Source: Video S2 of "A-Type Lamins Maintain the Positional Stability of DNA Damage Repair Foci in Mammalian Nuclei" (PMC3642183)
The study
The authors image lamin A, a filament protein of the nuclear membrane and nuclear interior, in living cells, and examine its behaviour and interactions around DNA damage.

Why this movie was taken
It follows lamin A and a DNA repair marker in the same cells during laser damage. The cells are human U2OS cells stably co-expressing GFP-lamin A (green) and dsRed-53BP1TD (red, a marker of DNA damage sites). This file shows the green channel alone; companion videos show red alone and the merge. Cells were pre-sensitised with Hoechst dye, then damaged with a 405 nm laser (per the methods, a circle about 1 µm wide for 1.2 s). The paper calls the GFP-lamin A enrichment at the nuclear membrane the lamina. Each frame is a maximum-intensity projection of a confocal z-stack, taken at 1 min intervals. Total duration, scale, exact moment of damage and positions of the damage spots are not given for this file.

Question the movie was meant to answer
How is GFP-lamin A distributed in the nucleus over time when DNA is damaged locally by laser, and does that distribution change or stay the same?

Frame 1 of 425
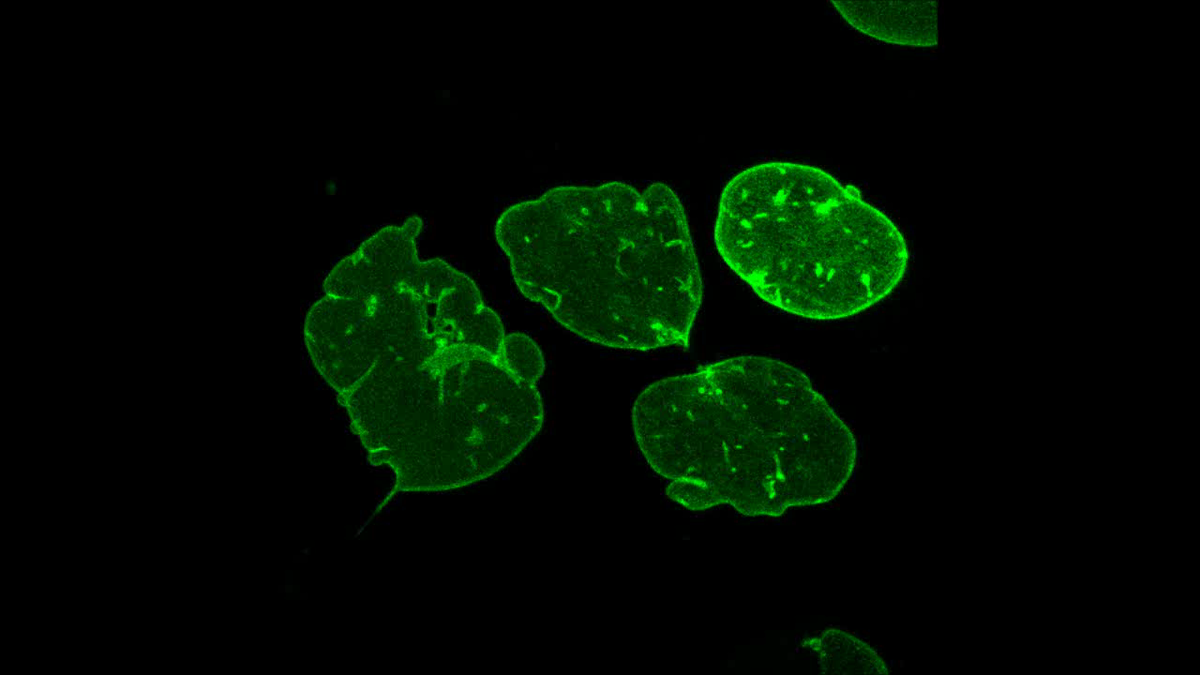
Lamin A is an intermediate-filament protein that polymerises beneath the inner nuclear membrane into the lamina, a meshwork that stiffens the nucleus and anchors chromatin. From other work, a smaller, more mobile pool is also known to occupy the nuclear interior. Both pools show in these U2OS nuclei: GFP-lamin A outlines each nucleus as a sharp rim and fills the interior with a fainter haze, which in a z-projection also includes lamina from the top and bottom surfaces. The short rods, curved strands and patches are probably folds or tubular invaginations of the envelope, as 3D imaging found for apparently internal GFP-lamin A in other cells [PMC539277], though some could be aggregates.

The nuclei already differ in shape. One is smooth, oval and brightest, probably expressing the most GFP-lamin A. Its neighbours are dimmer and lobed, and the most misshapen carries deep folds, blebs and a thin lamin-containing tail. Such shapes are common in cancer cells and with excess lamin A, so they cannot be read as laser damage.

The laser breaks DNA in small spots, where 53BP1 normally gathers within minutes; the test is whether lamin A redistributes too. In the companion 53BP1 movie of this field, 53BP1 at this moment is slightly concentrated at one spot in at least three of the four whole nuclei, beside scattered background foci. Damage has therefore probably just happened, making this an early post-damage reference rather than an undamaged one.

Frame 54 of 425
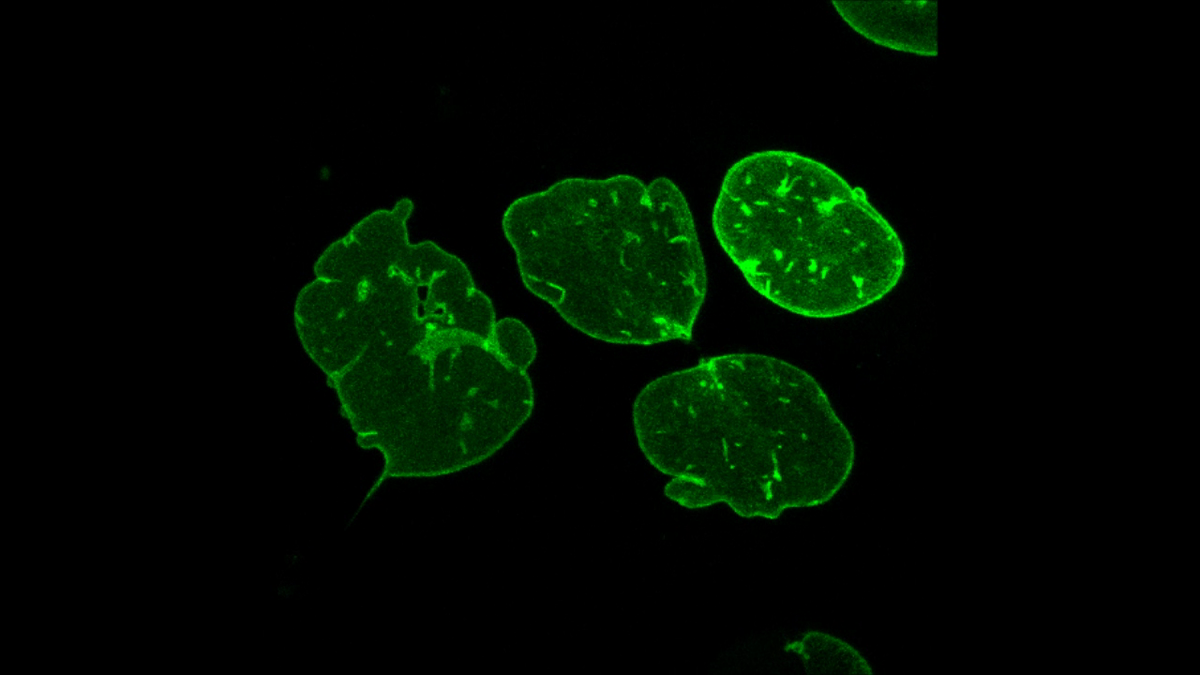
The lamina holds its pattern while 53BP1 gathers at the laser spots. This interval spans only about 12 min, because the file shows each 1 min time point for four or five frames. In the companion movie, one 53BP1 patch builds up in each of the four whole nuclei, reaching about five times the nuclear level in the middle and lower ones. Lamin A at those same two patches stays level with its surroundings, and every rim stays continuous. In the brightest nucleus the 53BP1 patch lies over a pair of lamin A rods, but both rods were already there at the start. Two more short rods just outside that patch brighten in the first few minutes. The nucleus also turns by about 5 degrees, so tilt or focus is a likelier cause than recruitment, although a local response is not excluded.

The nuclei move and flex. The lobed, tailed nucleus moves away from its neighbours with its folds intact, probably carried by the cytoskeleton as its cell shifts, and the lower nucleus soon smooths a shallow notch. The brightest nucleus's small bleb flattens by about 7 min and is round again by 12 min. Over the same minutes a line appears just inside the rim beside it, probably a shallow crease or the upper and lower envelope edges separating as the nucleus tilts, rather than new lamina.

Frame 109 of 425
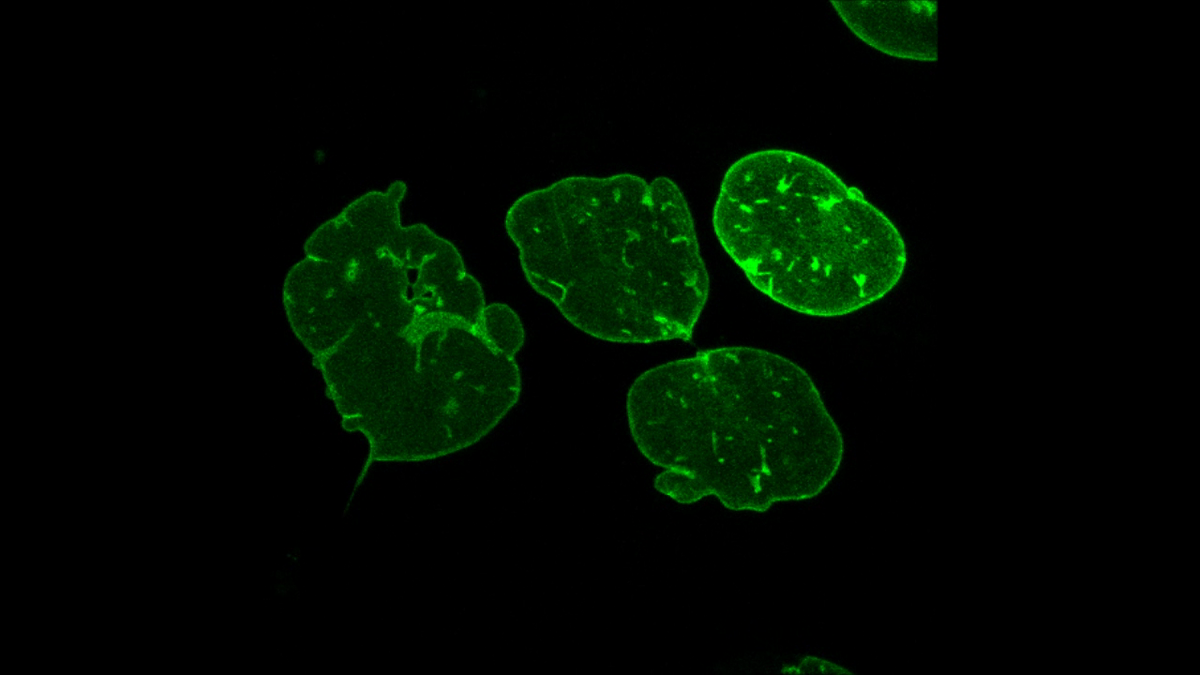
The lamin A network stays stable for about another 13 min while the nuclei are carried along as intact bodies. The tailed nucleus keeps drifting away from its neighbours with its lobes, folds and lamin-free gaps in register, and the lower nucleus shifts slowly too. The base of the tail moves sideways about twice as far as its visible tip, so the tip may be tethered, perhaps to the cytoskeleton or substrate.

Small changes look like envelope mechanics. A faint, thin line appears in the last minute or two across the middle nucleus, probably a shallow wrinkle in its upper or lower lamina. In the brightest nucleus, the line inside the rim by the bleb is no longer distinct, which favours a transient crease or tilt, and the bleb again flattens for a minute or two before rounding up. A broad haze strengthens beside its largest patch, perhaps as lamina at the top or bottom surface enters the projection; a larger interior pool cannot be excluded.

The companion movie shows 53BP1 still building at the laser spots. No compact lamin A focus forms at them and no rim gap opens, so recruitment to damage remains unsupported.

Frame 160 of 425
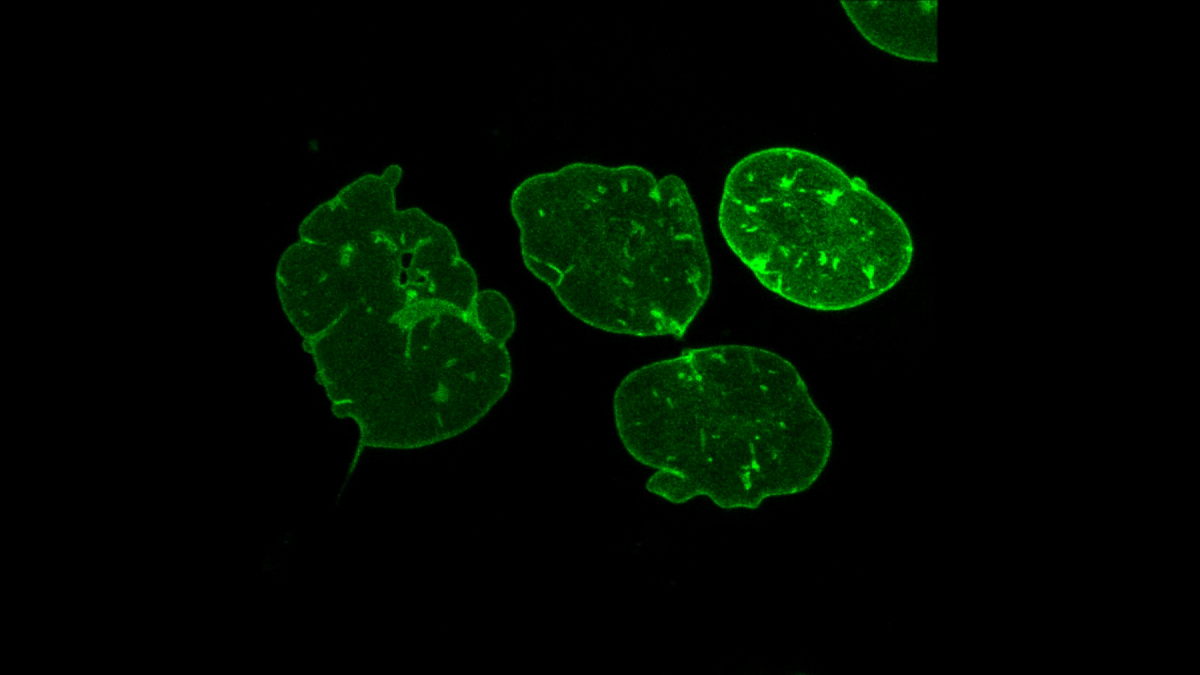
The lamina keeps its organisation for about another 12 min while forces on the nuclei shift and turn them. The middle nucleus rotates by about 6 to 9 degrees with its side pocket and folds carried along, and the lower nucleus moves toward the tailed one, which continues to drift with its tail and lamin-free gaps intact. The middle nucleus's pointed corner and the fold facing it on the lower nucleus move the same way as the gap between them narrows. Faint lamin signal appears at times in that gap, and the companion movie shows a short beaded strand of 53BP1 signal crossing it. The two nuclei are therefore probably joined by a thin nuclear bridge, although DNA is not imaged and shared cytoskeletal pull could add to the joint motion.

The thin line on the middle nucleus is gone within about 2 min, supporting a transient wrinkle. In the brightest nucleus, the haze beside the largest patch weakens and then returns, fitting changes in envelope position or focus better than steady growth of the interior pool.

No laser spot marked by 53BP1 gains a new lamin A focus, and no rim gap appears, so redistribution to damage remains unsupported.

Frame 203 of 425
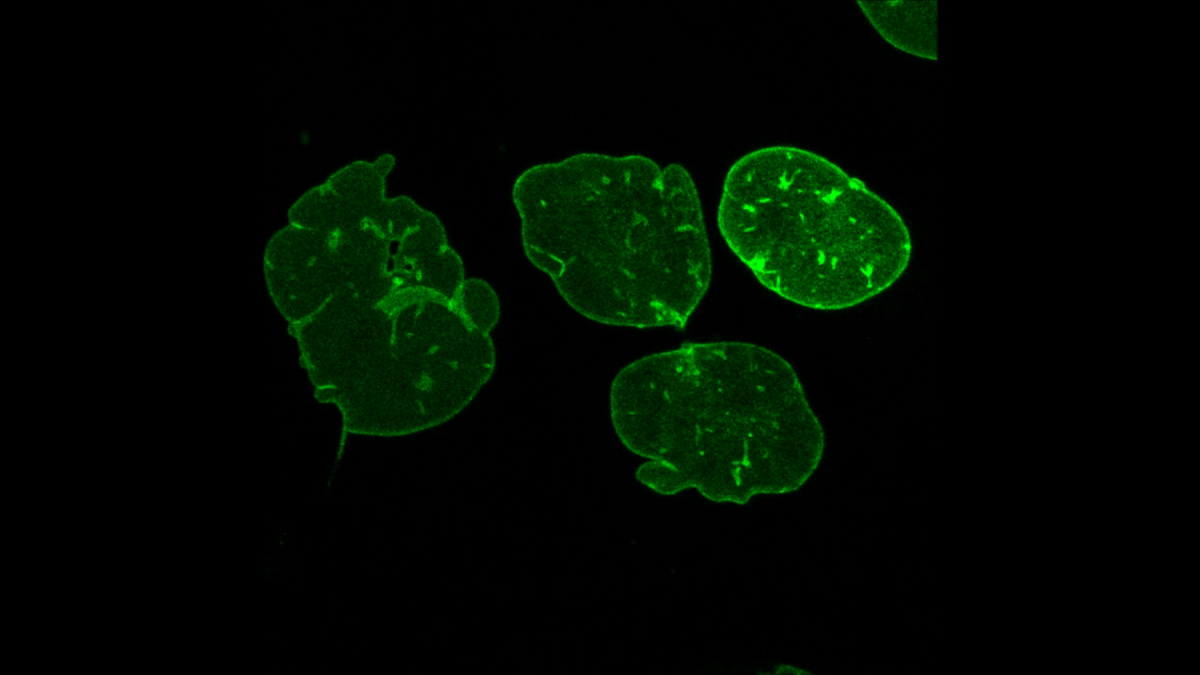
The lamina keeps its architecture for about another 10 min while the cells carry their nuclei along. The tailed nucleus drifts steadily, its lobes, crescent-shaped fold and lamin-free gaps in register, as expected if the lamin network moves as one elastic shell. Its tail now swings more upright and the visible tip advances too, though less than the base; this weakens my earlier idea of a fixed tether and suggests a lagging or slipping attachment.

The middle and lower nuclei again shift the same way, keeping a similar gap between corner and fold. That fits a bridge, but shared cell movement would do the same.

In the brightest nucleus, the small bleb flattens at about 40 to 44 min and is beginning to round up again at the end. Two short rods fade near 43 min just as others sharpen nearer the centre. Rods fading and appearing together suggest slight tilt or envelope relaxation, although local lamin loss cannot be excluded. Below, part of a lamin-positive nucleus comes back into view, probably the one that had drifted out of the field.

No new lamin A focus forms at a 53BP1-marked laser spot and no rim gap appears, so the pattern remains essentially unchanged.

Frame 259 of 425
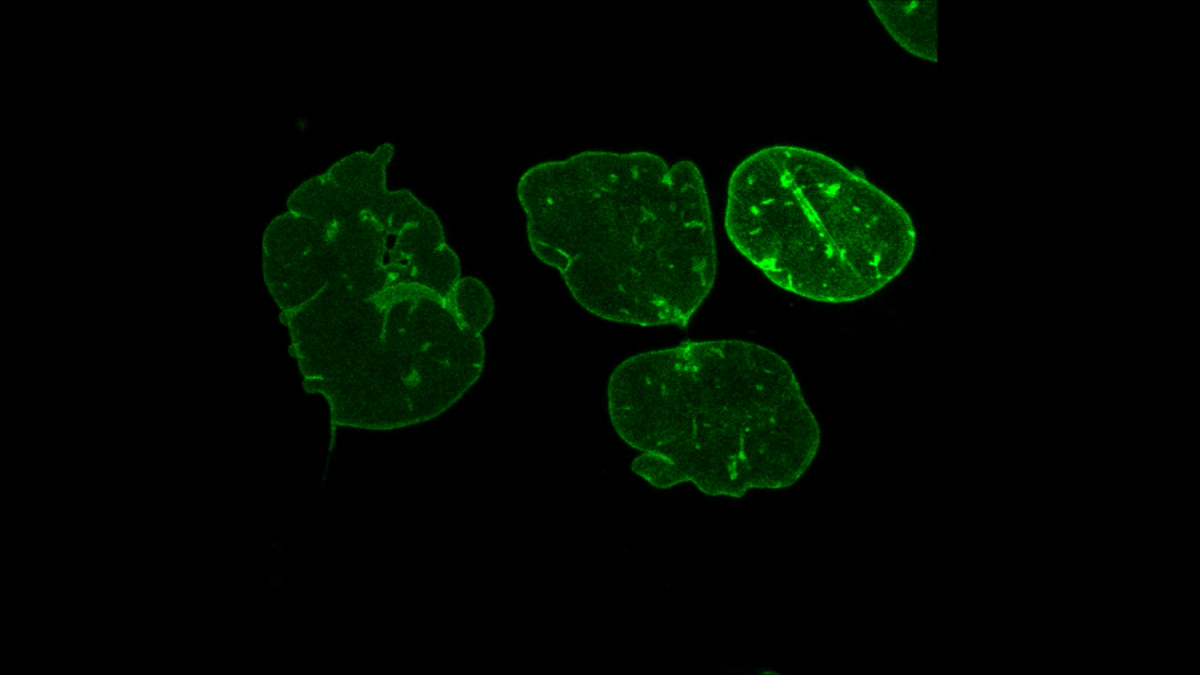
The brightest nucleus buckles its envelope. A faint streak shows at about 51 to 53 min, and within the next minute lamina forms a long, straight fold between the branched patch and the paired rods. The fold weakens at about 57 min, then strengthens again. Its paired bright edges fit two lamina sheets seen in an infolding. It runs at roughly 35 degrees to the nucleus's long axis, and the outline shrinks by about 4% along both axes, so a general loss of envelope tension, perhaps with cytoskeletal load, probably left excess envelope. Within the same minute the small bleb's lamin dome dims, which may reflect the same relaxation or a change in height.

Bulk lamin A assembly is less likely at this speed, since existing rods and rim persist. In the companion movie the fold's main part is not filled with 53BP1; one end reaches the laser spot over the paired rods. The fold is thus not lamin A gathering at the spot, although an indirect effect of damage cannot be excluded.

The middle and lower nuclei drift slightly apart sideways, yet the middle nucleus's corner and the facing fold stay close, strengthening the case for a bridge. The tailed nucleus drifts on with its folds and gaps intact. Elsewhere, lamin A's distribution holds.

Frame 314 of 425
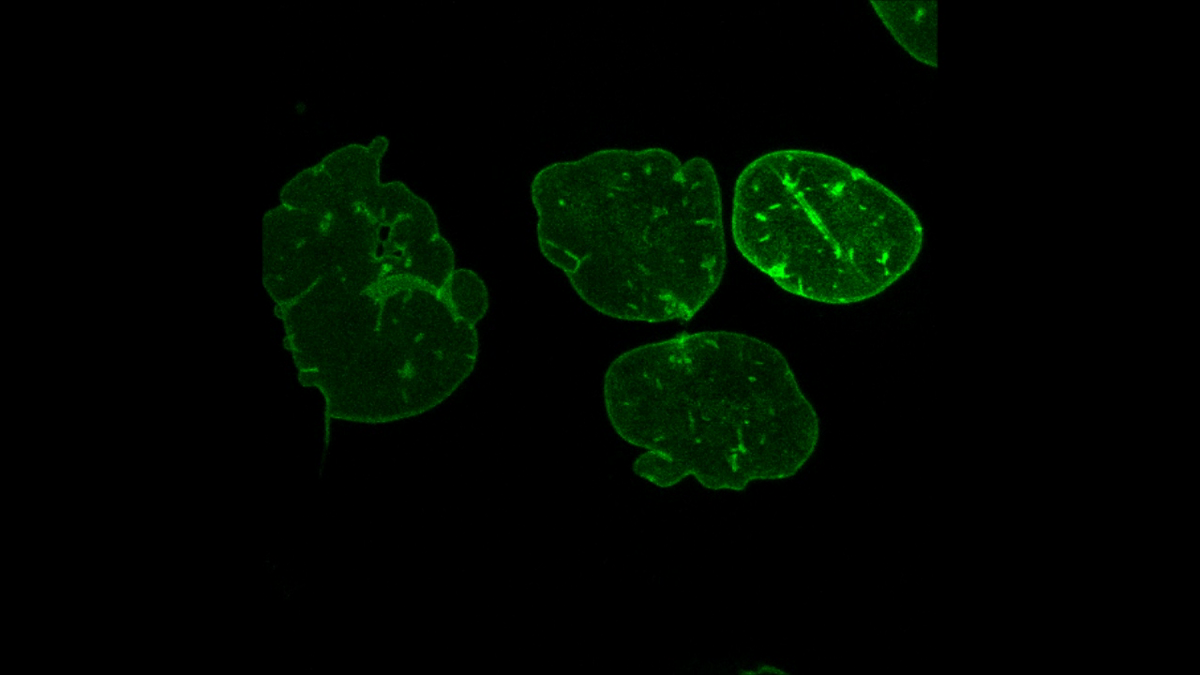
The brightest nucleus keeps its long envelope fold instead of relaxing it. Over about 13 min, the fold's paired edges merge into a nearly single line, while a fine crease extends beyond the branched patch toward the rim by mid-interval. The fold dims somewhat near 68 min and is strong again by the end. The infolded lamina sheets are probably closing together as creases spread from the fold's end, though tilt could also merge the edges in projection. The fold has now lasted about 19 min, much longer than the earlier wrinkles. Late on, the small bleb rounds up again and its rim brightens, so the fading of its dome was reversible.

The middle and lower nuclei slide past each other in opposite directions, yet the middle nucleus's corner moves less than its body and comes almost into contact with the facing fold, with faint lamin signal between them. This further favours a bridge. The tailed nucleus drifts on with its folds and gaps intact.

No compact lamin A focus develops at a 53BP1-marked laser spot and no lasting rim gap opens. Lamin A's overall distribution holds despite local bending.

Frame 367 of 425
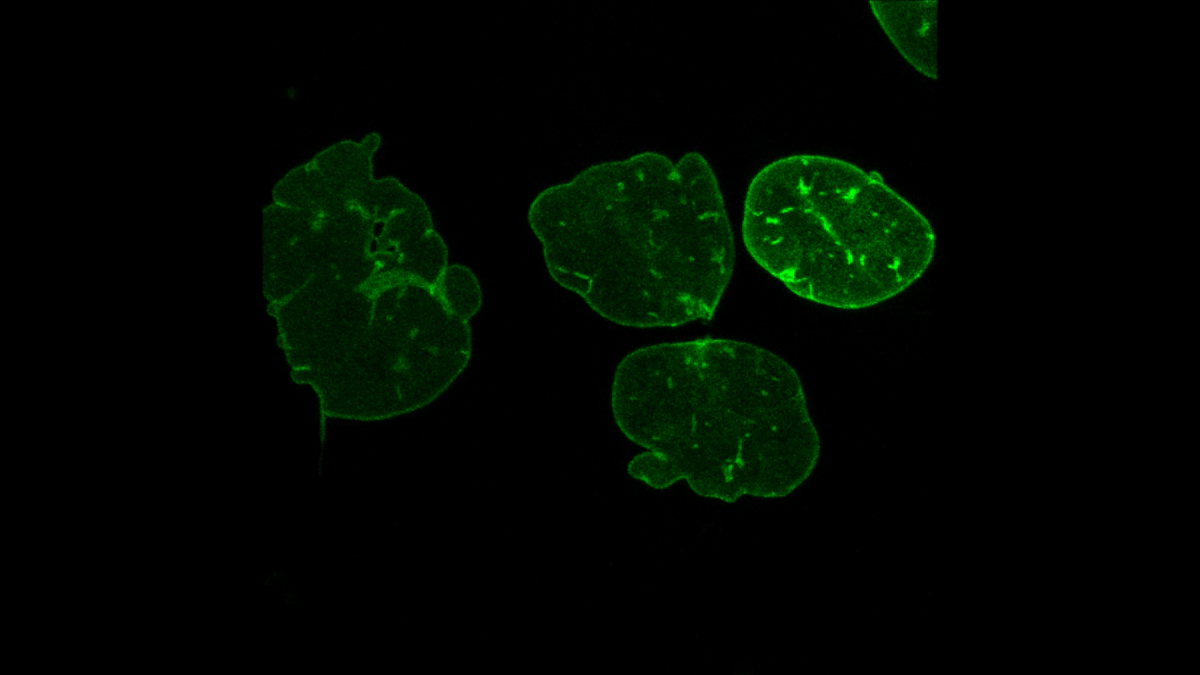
The middle and lower nuclei turn in opposite directions about their point of contact. Each rotates by roughly 12 degrees in about 12 min, carrying its rods and pockets with it. The middle nucleus's corner and the facing fold of the lower nucleus travel sideways together, about four times as far as either nuclear body, as a bridge or a shared local pull would produce. Their gap widens slightly.

The brightest nucleus first sharpens its long fold, which is strongest at about 76 to 81 min, then starts to lose it. Over the last few minutes the fold thins toward separate segments, and its fine far end is almost gone. The branched patch and paired rods at its ends remain, so the lamina is probably flattening elastically between more stable structures, although tilt could contribute. Meanwhile the small bleb bulges out with a distinct lamin rim. Excess envelope or internal pressure may be shifting there, but the frames cannot link the two events.

The tailed nucleus pauses, then drifts on intact. No compact lamin A focus forms at a 53BP1-marked laser spot, so the overall distribution holds.

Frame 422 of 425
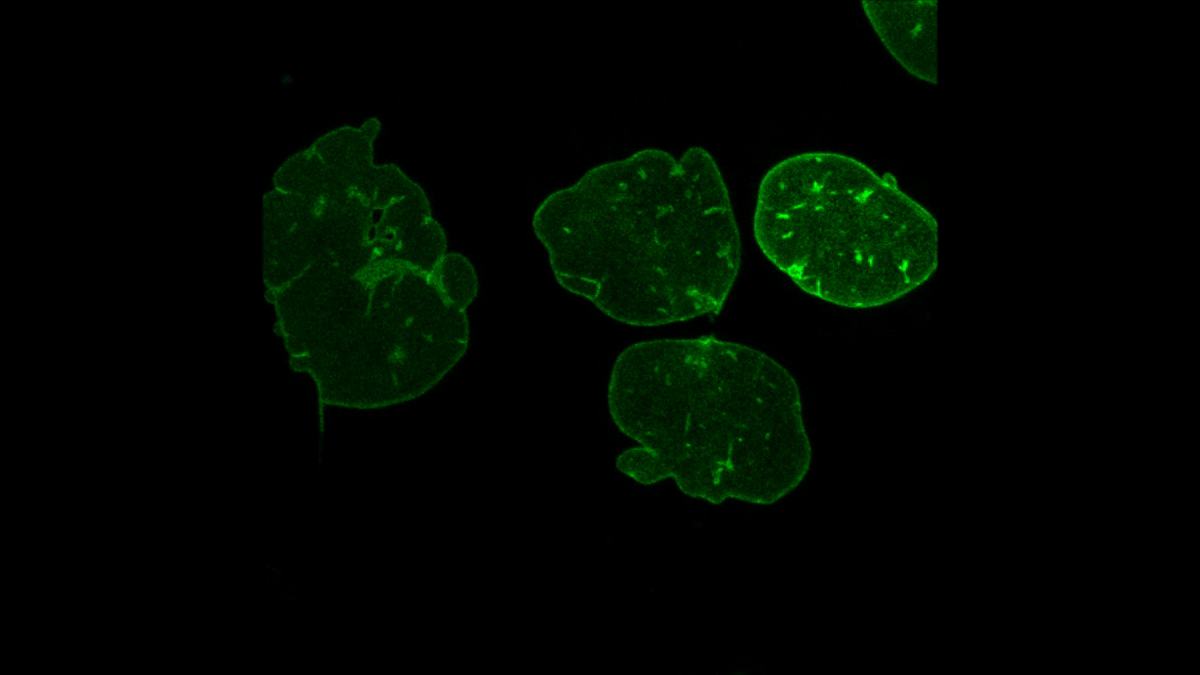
The brightest nucleus strengthens its long envelope fold once more, then loses it abruptly. The fold is stronger again at about 87 to 90 min, thins, and between 91 and 92 min disappears apart from a faint trace. It had lasted about 38 min. The branched patch and paired rods stay in place, so the lamina probably snapped flat elastically between more stable structures. Lamin disassembly at the fold is less likely at this speed, because it leaves no gap and the rim stays intact. A faint second line then shows just inside the rim beside the bleb, perhaps a shallow crease taking up slack or a slight tilt.

The middle and lower nuclei go on turning in opposite senses, by about another 6 to 8 degrees each. The lower nucleus's body shifts one way while its upper fold ends slightly the other way, following the middle nucleus's corner. Rotation alone could produce that, but it again fits a bridge joining the two. The tailed nucleus drifts on intact.

Near the movie's end, the companion movie still shows large 53BP1 patches in all four nuclei, yet no lamin A focus has formed at them. The overall distribution holds through local bending.

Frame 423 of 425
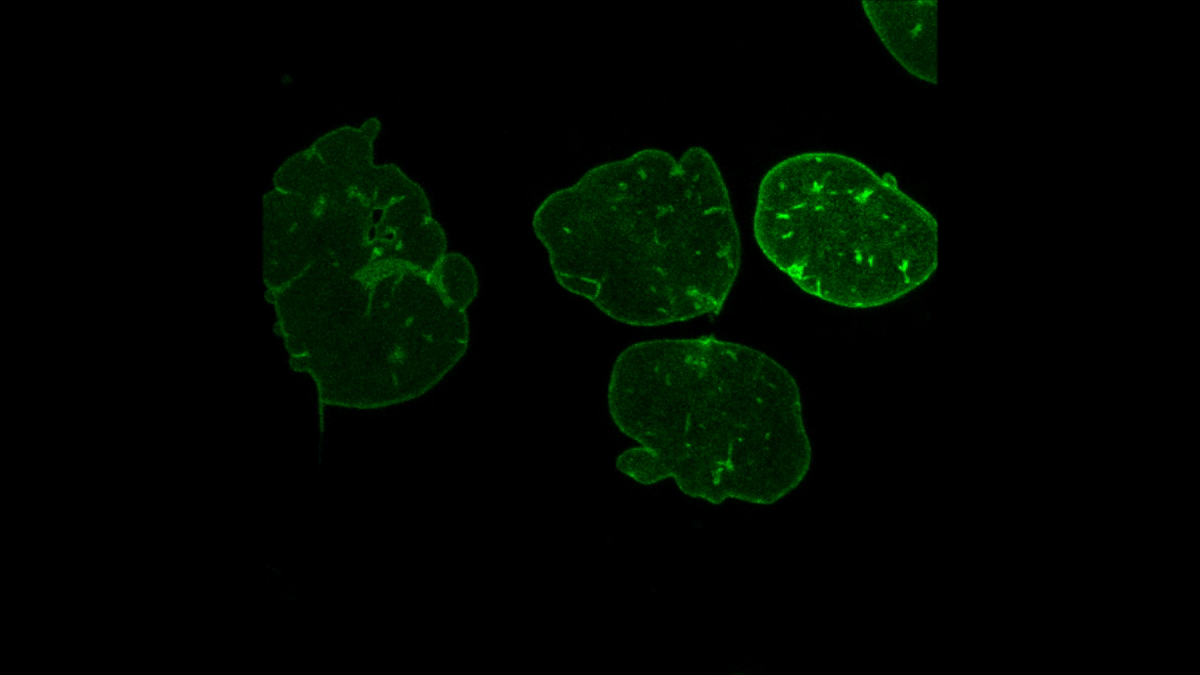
The lamina shows no change here because this frame repeats the same 1 min time point as the one before. Even the fine grain of the interior haze is the same, whereas freely moving lamin A and detector noise would reshuffle it between separate exposures. The frame therefore adds no independent evidence that the lamina is stable. It confirms only the end state at about 98 min: continuous rims, rods and patches in place, the long fold in the brightest nucleus absent, and no new lamin A focus.

